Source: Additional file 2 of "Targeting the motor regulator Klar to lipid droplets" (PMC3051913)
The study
Klar regulates microtubule motors, and its isoforms differ in their C-terminal regions. The authors study the C-terminal region unique to the Klar beta isoform, called the LD domain (114 amino acids), using a klar allele with a lesion in it and a GFP fusion of it. They ask what this domain contributes to where Klar sits in the cell and to transport of lipid droplets.

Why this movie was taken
It shows the GFP-LD fusion in a living early embryo. GFP-LD (green) was expressed in the female germ line with a Gal4 driver, so mothers supply it to their eggs. Single-panel confocal time-lapse at 1.35 images per second (about 0.74 s apart); 100 frames, so about 74 s if none were dropped. No clock is printed. Scale bar 7.5 µm. The exact embryonic stage, orientation and genetic background are not stated for this file; an otherwise wild-type embryo is likely.

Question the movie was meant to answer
How is the GFP-LD signal distributed in the living embryo, and how, if at all, does it change over time?

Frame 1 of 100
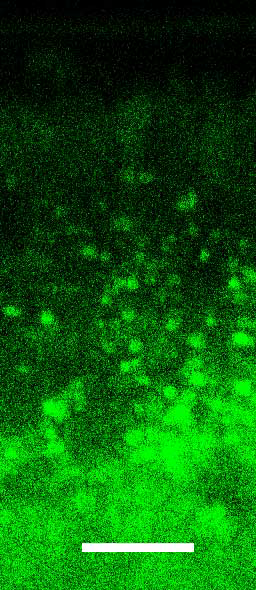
The early fly embryo packs its periphery with maternally supplied lipid droplets, fat stores roughly half a micrometre across. In other work, kinesin-1 and cytoplasmic dynein drive each droplet back and forth along microtubules whose minus ends lie near the surface and whose plus ends point toward the yolk. Klar regulates these motors, and developmental shifts in net travel make droplets gather inward or spread outward. Here the mother has loaded the egg with GFP-LD, only the C-terminal domain unique to Klar beta. The experiment asks whether this piece alone finds a target, and whether that target moves.

GFP-LD is already concentrated on discrete bodies rather than evenly dissolved: separate puncta, mostly under about 1 µm as imaged, stand above a weak haze that may be unbound fusion protein. Their size fits single droplets or small groups blurred by the optics, but no droplet dye confirms this. Puncta are sparse toward the dim end, probably the embryo surface, and merge into large clusters and a bright mass at the other, probably deeper, end. That gradient would suit inwardly gathered droplets, although yolk autofluorescence could contribute and the stage is unstated. Whether the puncta travel cannot be judged from one frame.

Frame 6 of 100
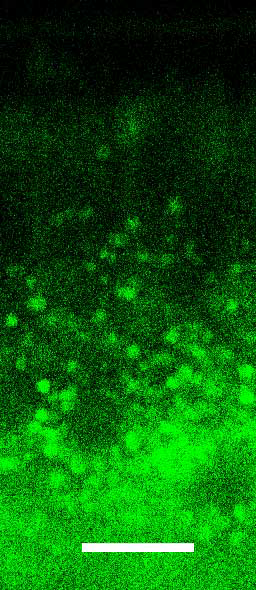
The bodies carrying GFP-LD are moving, and each moves independently of its neighbours, as expected if motors pull them one by one. Over about 3.7 s, one of the outermost puncta appears to travel about 3 µm inward, fast at first and then slower, if it is the same body throughout. Nearby, an elongated signal separates: one part stays put while a streak extends inward from it. A pair slightly deeper barely shifts, which argues against bulk cytoplasmic flow or drift of the embryo.

Inward travel would be plus-end-directed, so probably kinesin-1, if the dim end is indeed the surface. Two larger bodies resolve into separate puncta, suggesting that at least some were groups rather than single large droplets, though puncta entering the optical section could contribute.

The outside-to-inside gradient and the deep bright mass persist, so these movements have not yet produced visible net redistribution. Such motility supports lipid droplets as the target without proving it, and does not show that LD drives the motion.

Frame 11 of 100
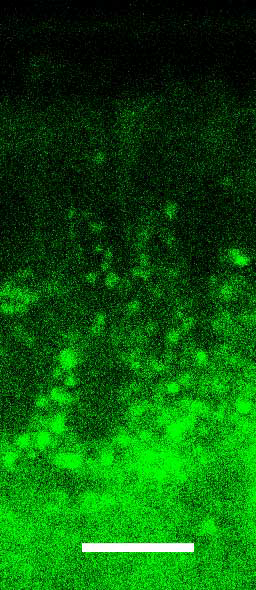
The bodies carrying GFP-LD now show travel in both directions, as expected for cargo that both kinesin and dynein can move. Near the right-hand margin of the section, one bright punctum moves about 1 µm outward in a single 0.74 s step, possibly after an even longer outward step if it is the same body seen just before, then hardly moves for the next 2 s. If the dim end is the surface, that is a minus-end run, probably dynein-driven, followed by a pause. Meanwhile a mid-depth punctum creeps inward by just under 1 µm.

The earlier inward traveller slows but still creeps about 1 µm farther inward, growing diffuse. A brighter body on its right and a faint one nearer the surface both keep their depth, so the tissue is not simply drifting.

Deeper, a weak punctum becomes a bright elongated body, then a compact one that stays put: probably droplets meeting, or one entering focus, rather than new GFP-LD binding within a second. A cluster near the left-hand margin appears and loosens equally fast. The overall gradient is unchanged.

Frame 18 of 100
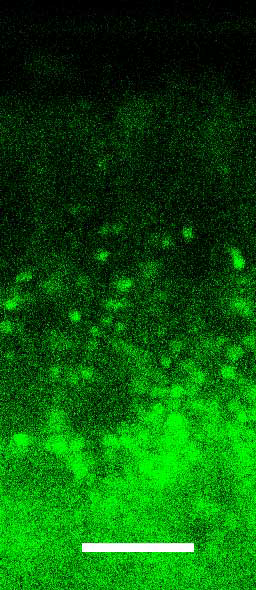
Bodies carrying GFP-LD keep gathering and parting within seconds, as expected of cargo whose motors switch on and off individually. The longest excursion is outward: to the left of the bright right-margin signal, a weak punctum climbs about 3 µm between frames 11 and 16, brightening as it probably enters focus, then stops. If the dim end is the surface, this suggests a dynein run of several seconds. Meanwhile, an outer central body slides nearly 2 µm inward by frame 15.

On the left, a body moves more than 1 µm outward toward another that hardly shifts; by frame 15 one compact body stands there. It lengthens at frame 16, and by frame 17 only weak puncta remain. More probably droplets met and scattered, or left the optical section, than fused. The fading is too abrupt for bleaching, and neighbouring puncta stay bright, so loss of GFP-LD seems less likely.

The bright right-margin signal opens into two adjoining bodies at frames 13–14 and again at 16–17, yet stays within about half a micrometre of its place, probably paused or tethered. The faint outermost punctum creeps inward by a similar distance. The deep accumulation persists.

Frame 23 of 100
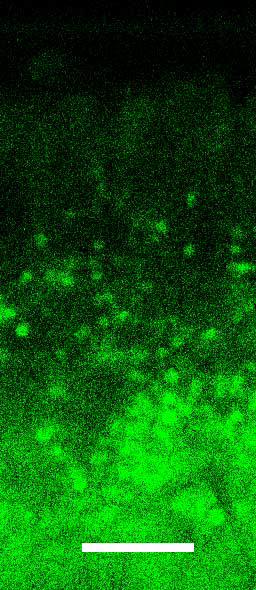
The bright pair near the right margin now parts, so these were two GFP-LD-carrying droplets, or groups, side by side rather than one paused cargo. They still touch at frame 19 and are distinct by frame 20. By frame 21 they lie almost 2 µm apart, the inner one having crept inward while the outer shifted outward. Close neighbours moving oppositely suggests each responds to its own motors.

The longest run is on the left, where a mid-depth punctum holds until frame 19 and then travels about 2.4 µm outward by frame 23, fastest at the start, to join a loose cluster. If the dim end is the surface, dynein probably drives it. A body at the left margin barely shifts meanwhile, so flow is unlikely.

To the left of the parted pair, an isolated punctum creeps inward by under half a micrometre over 3 s, then shifts about 0.7 µm in the final step if it is the same body. In that same step a neighbour moves nearly 1 µm outward.

Deeper, one bright chain weakens while another cluster emerges, probably exchange with other focal planes or dispersal. The overall gradient persists, so opposing runs still produce no clear net transport.

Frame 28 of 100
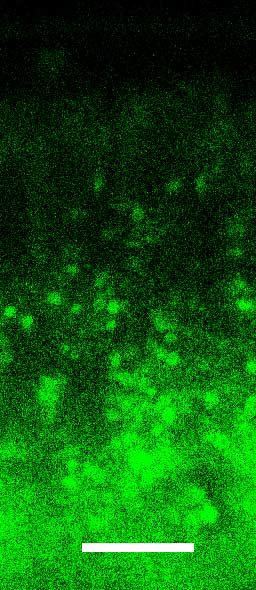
Outward runs are prominent among the outermost bodies, yet individual bodies still set their own course. Among these GFP-LD-carrying bodies, two jump roughly 0.8 to 1.5 µm outward in a single step at frames 24 to 25, while the one farthest to the right creeps out about 1 µm over the whole 3.7 s. Deeper, a mid-depth punctum runs the other way, about 2 µm inward by frame 26 if it is one body. Droplets at the left margin barely shift, so whole-embryo drift cannot explain either. If the dim end is the surface, dynein probably drives the outward runs and kinesin the inward one. By frame 28, two of the outer bodies part, one going about 1 µm inward and the other outward.

Near the right margin, a bright body creeps inward as a deeper one runs outward; they form one signal by frame 26 and two again by frame 28, so encounters look transient. On the left, a deep body advances outward in steps toward a weaker cluster, and a broad patch results, from crowding or blur during a run.

The inward-rising gradient persists.

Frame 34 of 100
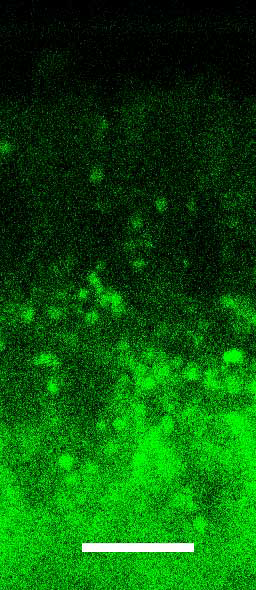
Two GFP-LD-carrying signals now approach from opposite directions and join, so neighbouring droplets seem to be driven by opposing motors at the same moment. Near the right margin, one compact body runs steadily inward, about 2.7 µm from frame 28 to 32 at just under 1 µm per second, then slows. If the dim end is the surface, that is a sustained, probably kinesin-driven run. Below it, several bodies gather into one bright signal by frame 32, which advances about 1.5 µm outward by frame 34, when a single elongated signal remains. Earlier pairs parted again, so contact is likelier than fusion.

Nearer the surface, one punctum drifts outward slightly, then reverses and runs almost 2 µm inward between frames 30 and 33, fastest in the last step, before stopping. If it is a single droplet, it probably switched from dynein to kinesin. The outermost tracked punctum still creeps outward.

The broad left-side patch condenses by frame 32 and is two bodies by frame 34, favouring crowding over motion blur. Two weak puncta appear further out, too few to show net outward transport.

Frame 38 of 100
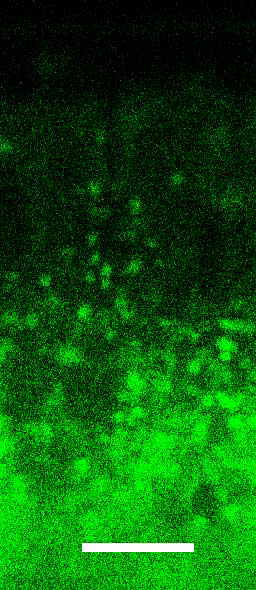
The loose mid-depth cluster of GFP-LD-carrying bodies disperses, fitting droplets that gather without fusing. Its bright elongated core, compact at frames 35 and 36, loosens by frame 37 and becomes separate puncta by frame 38, some farther out, though traffic through the optical section could contribute.

Nearer the surface, one punctum runs outward by about 2 µm over 3 s along an oblique path, probably under dynein. In the last step, two bodies less than 3 µm apart move oppositely: one jumps inward and the other outward, each by nearly 1 µm. The outermost tracked punctum has turned and creeps inward, while one at the left margin holds its place. Direction is therefore set droplet by droplet.

Near the right margin, the joined signal resolves into a larger body with a smaller one on its inner side. Its outward run slows sharply, and the two remain in contact, possibly tethered.

The gradient persists. A dark pocket in the deep mass probably marks a yolk vesicle excluding GFP-LD.

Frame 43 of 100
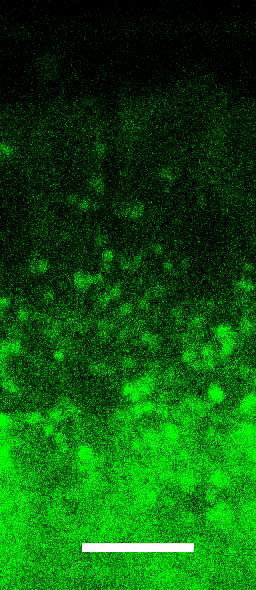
Some GFP-LD-carrying bodies now travel the same way at different speeds, so one catches another, again as expected if each droplet has its own motor activity. On the deeper right side, a body advances outward by almost 2 µm in about 3 s, probably under dynein. A neighbour ahead of it moves only about half a micrometre before they form one compact signal at frame 43; whether they fused cannot be told. Nearby, the larger right-margin body runs about 1.2 µm outward by frame 40, then stalls, so its earlier slowing was a pause. A bright cluster between these and mid-depth changes shape but stays in place, arguing against flow.

At mid-depth, puncta line up obliquely at frame 41, perhaps sharing a microtubule track, but the row breaks up in the next step.

The gradient persists. The deep dark pocket becomes less distinct, so a passing gap between droplets is as plausible as the yolk vesicle suggested earlier.

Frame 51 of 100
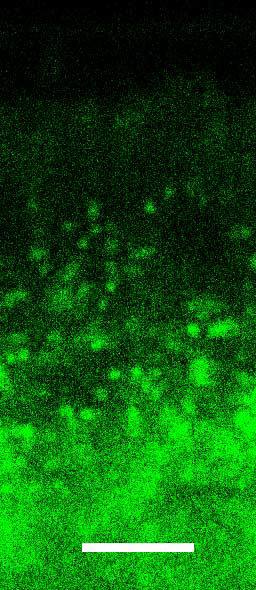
Several bodies carrying GFP-LD now reverse, as if control on each droplet passes between opposing motors. On the deeper right side, the compact signal formed at frame 43 runs outward by about 1.2 µm, stops at frames 46 to 47, then backs inward by roughly 0.7 µm. A weak punctum appears on its inner side at frame 44, so the earlier pair may have parted rather than fused.

Nearer the surface, one punctum does the opposite over the same seconds, running nearly 2 µm outward from frame 46 to 48 before pausing and turning inward by the last step. A neighbour barely shifts until frame 48, then moves about 1 µm inward, so drift cannot explain these turns.

The right-hand cluster stretches into a branched chain at frame 48 and resolves into three bodies by frame 50, showing its droplets were not fused. Its inner body then touches the compact one. Despite this exchange, the gradient persists.

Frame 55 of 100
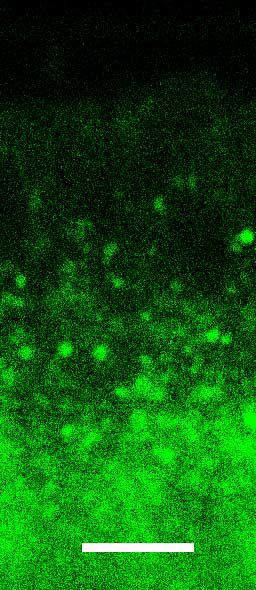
Motors again act separately on each GFP-LD-carrying body, and the clearest runs are outward. The outermost punctum travels about 1.3 µm outward by frame 53, pauses, then slips back about half a micrometre by frame 55, too far for thermal jiggle alone and probably a dynein run if the dim end is the surface. Its neighbour edges outward by under half a micrometre and slips back too. A bright body crosses into the section from beyond the right margin at frame 54, next to a weaker punctum, and moves about 0.6 µm farther outward in the next step. Meanwhile, a deeper central punctum creeps inward by just over 1 µm in 3 s, and a mid-depth punctum scarcely changes depth, so flow is unlikely.

The deeper-right compact signal brightens at frame 52, broadens by frame 54 and leaves a dim patch, suggesting droplets scattering or leaving focus. The cluster outside it sharpens into two puncta, again favouring contact over fusion. A bright mid-depth punctum appears abruptly at frame 54, probably entering the section. The gradient persists.

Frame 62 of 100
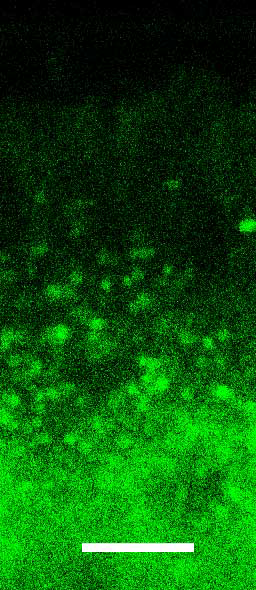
GFP-LD-carrying bodies can briefly move together before each resumes its own course. Three mid-depth bodies on the left all shift about 0.4 to 0.6 µm inward from frame 55 to 57, by shared local movement or similar motor activity. Whole-embryo drift is unlikely, because the right-margin body moves about 0.6 µm outward over the same steps. The middle of the three then moves about 1 µm outward by frame 59, probably under dynein, while the other two weaken. By frame 60 a bright body stands farther out, then moves nearly 1 µm inward as the middle one creeps outward.

The right-margin body slips back by frame 59, runs outward again by frame 60, then stalls: fitting motor switching or a tug on a tether. Its weak companion goes the other way, slipping nearly 1 µm inward by frame 59 as it becomes diffuse, so the two were not fused.

The deeper-right patch becomes a compact body at frame 56 and then holds its depth, probably droplets regrouping or one entering focus. The inward-rising gradient persists.

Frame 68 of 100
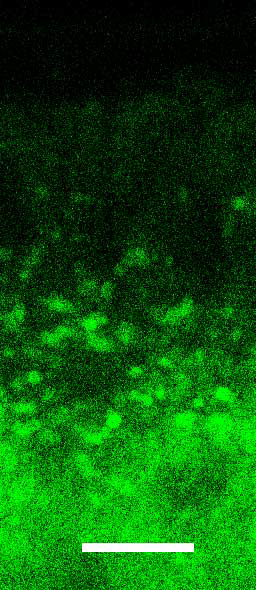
The droplet-sized bodies carrying GFP-LD still choose direction individually, most clearly in a single step from frame 65 to 66: the right-margin body moves about 0.6 µm outward while the outermost punctum slips nearly half a micrometre inward. The right-margin body's earlier stall was therefore a pause. It advances about 1.5 µm by frame 66 in two bouts separated by a brief halt, then stops, as expected of intermittent dynein pulling if the dim end is the surface. A deeper-right body holds its depth throughout, arguing against flow.

Contacts remain short-lived. At mid-depth on the left, a compact body broadens by frame 67 and resolves into two lobes at frame 68. The deeper central cluster loosens by frame 66, its droplets dispersing or leaving the section.

Inward of the left-side bodies, a dim region a few micrometres across becomes clearer from frame 64 and persists. A yolk vesicle excluding droplets is possible, but so is a gap left by traffic. The overall gradient remains.

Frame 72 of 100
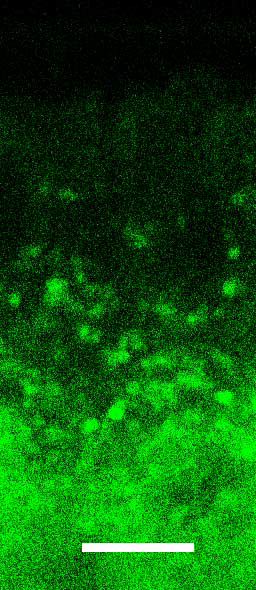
Several conspicuous bodies run outward in this interval, though others go inward and no general shift results. One deep body shows how quickly a droplet-sized cargo can change course. The compact GFP-LD-carrying body just outside the deep mass runs outward by just over 1 µm from frame 68 to 70, then backs inward by roughly 0.7 µm, as if its kinesin regained control from dynein, assuming the dim end is the surface. A deeper-right neighbour hardly shifts as this happens, so flow is unlikely.

Near the right margin, two puncta each advance about 1.5 µm outward from frame 69, the inner one covering 1 µm in the last step, while the outermost body stays almost put. A left mid-depth body holds its depth until frame 70, then moves about 1 µm outward. Farther out, a punctum seems to jump over 2 µm outward in two steps, if it is one droplet.

The bright central cluster opens into separate bodies, again favouring contact over fusion. The dim region inward of it persists, and the overall gradient remains.

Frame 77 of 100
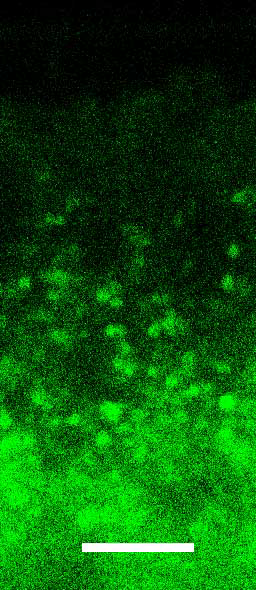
The outward travel of the last few seconds does not persist: several droplet-sized, GFP-LD-carrying bodies turn inward, as expected if their motors soon switch again. Among the outermost puncta on the left, one runs nearly 2 µm outward by frame 74, then backs inward by about 0.7 µm in a single step. It may retreat farther, but a weak neighbour makes its identity uncertain.

Near the right margin, the outer of two puncta jumps about 0.7 µm outward, pauses, then returns inward from frame 76. The inner creeps outward until frame 76 and turns only in the last step. These staggered turns, and a deeper-right body that barely shifts, argue against flow.

At the left margin, a body advances just over 1 µm outward by frame 76, then stops. A mid-depth punctum moves obliquely inward by about 1 µm by frame 74, dimming as it goes, probably leaving focus. The bright left cluster spreads into weaker puncta, again favouring contact over fusion. The gradient persists, so reversals limit net transport.

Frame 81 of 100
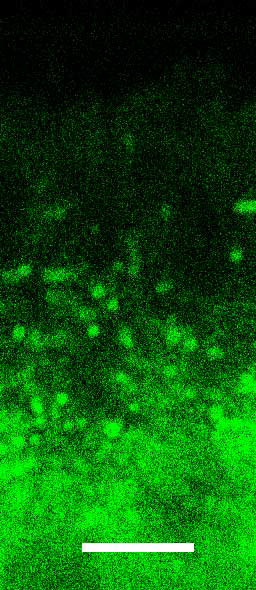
The motors again pull neighbouring GFP-LD-carrying bodies in opposite directions, and runs are brief. Deeper on the right, one punctum advances about 0.9 µm outward, mostly by frame 79, then nearly stops, while a loose cluster outside it condenses and slides inward by a similar distance. They end close together but still distinct. A punctum nearer the margin jumps about 1 µm outward from frame 79 to 80, then pauses. The large deep central body instead moves about 0.9 µm inward in one step, to frame 79, then almost stalls; if the dim end is the surface, that suggests a short kinesin run.

A left-margin body creeps inward, then turns at frame 79 and travels just over 1 µm outward, fitting a switch to dynein. The inner right-margin punctum continues inward and fades by frame 80, probably leaving focus, while the outer only creeps inward.

A faint punctum appears unusually near the surface at frame 80, probably entering the section; one body does not indicate net outward transport. The gradient persists.

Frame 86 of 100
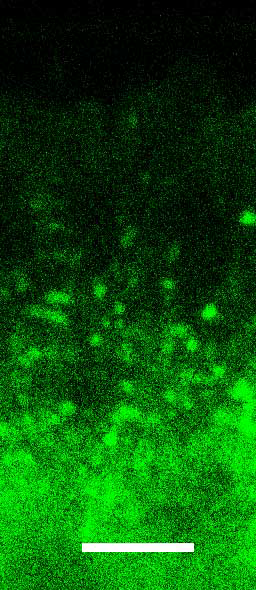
Inward runs now follow several outward excursions, while individual droplets still set their own timing. Just outside the dim region, one GFP-LD-carrying body moves about 0.9 µm outward and meets a neighbour at frame 82; the broad signal splits by frame 83, and the inner part travels about 1 µm farther inward by frame 86, so this encounter too was transient. A deeper left-side body goes outward by about 0.8 µm, pauses until frame 83, then returns past its starting depth, fitting two handovers between dynein and kinesin if the dim end is the surface. Shared local movement could contribute, but a mid-depth body on the right holds its place throughout, arguing against broad flow.

Another right-side punctum creeps steadily inward by just over 1 µm, and the punctum just inward of the right-margin body starts inward only after frame 83, then fades, probably leaving focus. The faint near-surface punctum instead jumps about 1 µm outward from frame 83 to 84 and stops.

A right-side punctum brightens by frame 85 with little change in depth, probably entering focus or meeting another droplet. The dim region and overall gradient persist.

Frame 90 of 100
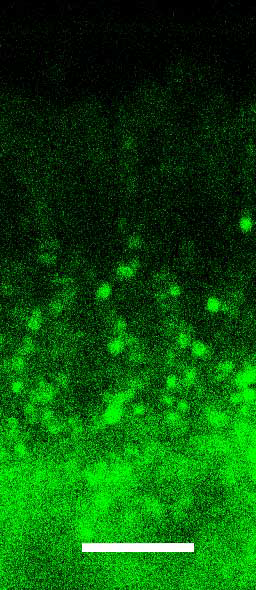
Two clear outward runs stand out, while bodies on the left slide inward, so GFP-LD-carrying bodies still start, stop and turn separately. The deep central body advances steadily, about 1.6 µm over 3 s, and closes on a slower neighbour until they form one elongated signal; contact is likelier than fusion, as before. At mid-depth, one punctum runs about 2.5 µm outward and brightens, if it is the same body throughout, passing a neighbour that stays within about half a micrometre of its depth. If the dim end is the surface, both runs fit dynein, and the stationary neighbour argues against flow.

On the left, several mid-depth bodies instead shift inward by about half to 1 µm. The near-surface punctum also turns inward after frame 87 and travels about 1.5 µm, fastest from frame 88 to 89, probably after kinesin takes over. The right-margin body slips inward by about half a micrometre, then stops.

Deeper on the right, one elongated signal resolves into two puncta by frame 88, which drift apart to just over 1 µm, so these droplets had not fused. The overall gradient persists.

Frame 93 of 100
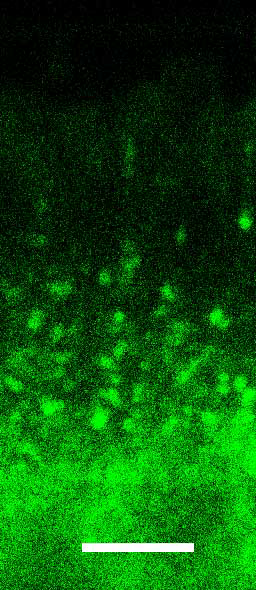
The two right-side GFP-LD-carrying bodies that had begun to separate keep parting, which again fits neighbouring droplets driven by opposing motors. By frame 92 the outer one has gone outward by under 1 µm and become diffuse, while the inner has crept inward by a similar distance. At frame 93 an oblique signal over 2 µm long replaces the inner one: probably droplets aligned along a track, or a fast run blurred during scanning.

The deep central pair also resolves into separate bodies by frame 92, so contact had not led to fusion. The larger stops its outward advance and stays deep. Mid-depth, one punctum moves outward by about 1 µm, then stalls, while a bright right-side body slips inward by about 0.7 µm and stops. On the left, a loose cluster condenses and shifts inward by under 1 µm, but a left-side body farther out holds its place, arguing against flow.

A faint radial streak persists near the surface along the line the near-surface punctum had just followed, within a column of brighter haze. Droplets in the cytoplasm between two nuclei could look like this, though no nuclear marker shows it. The gradient remains.

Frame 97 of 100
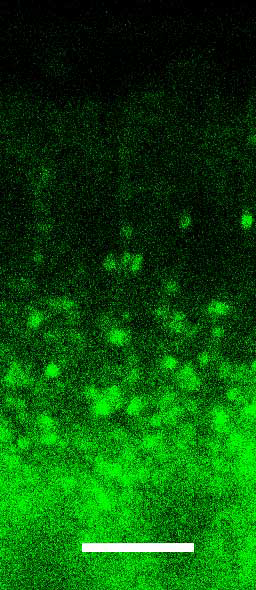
Outward runs are common among the outermost bodies, but droplets close by still start, stop or turn on their own, as expected of separately motored cargo. One left-hand member of the outer central group advances about 1 µm outward by frame 96, then nearly stalls, while a punctum to its right holds until frame 95 and then moves outward by a little under 1 µm. The right-margin body and a left mid-depth body barely shift, so drift is unlikely.

On the right, a bright body jumps about 0.7 µm outward in one step and halts, leaving its companion behind, so the two were not fused. Deeper, a punctum runs about 1.2 µm inward from frame 94, probably under kinesin if the dim end is the surface. The deep central pair touches again at frame 96.

The oblique signal lasted only one frame, favouring a run or chance alignment over a stable row, and the radial streak fades after frame 94, so it too was transient. The gradient persists.

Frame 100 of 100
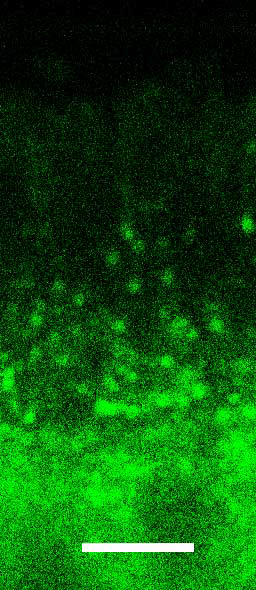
Neighbouring droplet-sized bodies carrying GFP-LD still run in opposite directions to the end of the movie. In the outer central group, the right-hand member, which had just been moving outward, turns inward and covers about 1.6 µm in 2.2 s, probably a handover from dynein to kinesin if the dim end is the surface. The middle member moves outward by nearly 1 µm, while the left one stays within about half a micrometre of its place, so flow cannot explain the split.

The deep central cluster loses its outer lobes as puncta appear just outside it, and its core then touches the neighbour beside it, again contact rather than proven fusion. A compact left-side body breaks into weak puncta, dispersing or leaving focus.

Over roughly 74 s, then, GFP-LD stays largely on discrete, bidirectionally moving bodies while the inward-rising gradient persists. That supports LD targeting droplets, but without a droplet marker or a control it cannot show that LD regulates their motors.

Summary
In other work on early fly embryos, kinesin-1 and dynein move lipid droplets both ways along peripheral microtubules, and Klar regulates these motors (PMC10449164). Here GFP-LD marks discrete, droplet-sized bodies from the first frame (0 s), sparse toward the probable surface and crowded deeper. They move throughout. An outer body travelled about 3 µm inward by frame 6 (4 s) and another about 3 µm outward in frames 11–16 (7–11 s); later runs reached about 2.7 µm inward (frames 28–32, 20–23 s) and 2.5 µm outward (frames 86–90, 63–66 s). Runs, stalls and reversals alternated within seconds, as at frames 30–33 (21–24 s), 68–72 (50–53 s) and 97–100 (71–73 s). Neighbours often moved oppositely while others held still, so broad flow or drift is unlikely. Probably each body's own motors set its course, with inward runs kinesin-driven if the dim end is the surface. Bodies met and usually parted. Local patterns changed continually, but the inward-rising gradient shifted by less than 1 µm, so two-way traffic produced little net movement.

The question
The movie answers this partly. It shows clearly that GFP-LD is concentrated on discrete bodies above a weak haze, with most signal deep (frames 1, 28, 55, 81, 100). Individual bodies change place within seconds in both directions (frames 1–6, 11–16, 46–51, 97–100), while the overall distribution stays much the same for about 74 s. The haze fades by about a fifth, probably from bleaching. Size and motility suit lipid droplets, supporting LD as a targeting domain, but there is no droplet marker. Yolk autofluorescence may add to the deep signal. Without an LD-lacking or GFP-only control, the movie cannot show that LD is required for localization or alters transport, nor describe slower developmental redistribution.

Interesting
1. A peripheral layer roughly 10 µm deep contains weak haze but few puncta (frames 1, 28, 55, 100). Its haze is patterned, with radial columns beside haze-poor patches, including an oval about 3 µm wide on the right. The companion GFP-LD movie shows a regular row of haze-poor ovals here, probably blastoderm nuclei, with puncta mostly beneath. Nuclei therefore probably exclude droplets from much of this layer, and the dim end is probably the surface; inward clearing could add to it. I am fairly confident of the orientation, less of the cause. Imaging nuclei, microtubules and a droplet dye across staged embryos would test this.

2. Bodies repeatedly touch and part (frames 18–23, 43–51, 81–83, 90–93), suggesting that droplets resist fusion or tether briefly. I am fairly confident that contacts are transient, but less so that the bodies truly touch, because they may overlap in depth. Fast volumetric imaging with two-colour droplet labelling would help.

3. Motile and nearly stationary bodies lie side by side (frames 86–90, 97–100). Droplets may differ in active motors, tethering or track access. The contrast is clear over seconds, but whether it reflects lasting differences is unknown. Longer, faster tracking with labelled microtubules, comparing GFP-LD amount with run length and repeating this in klar mutants, could tell.

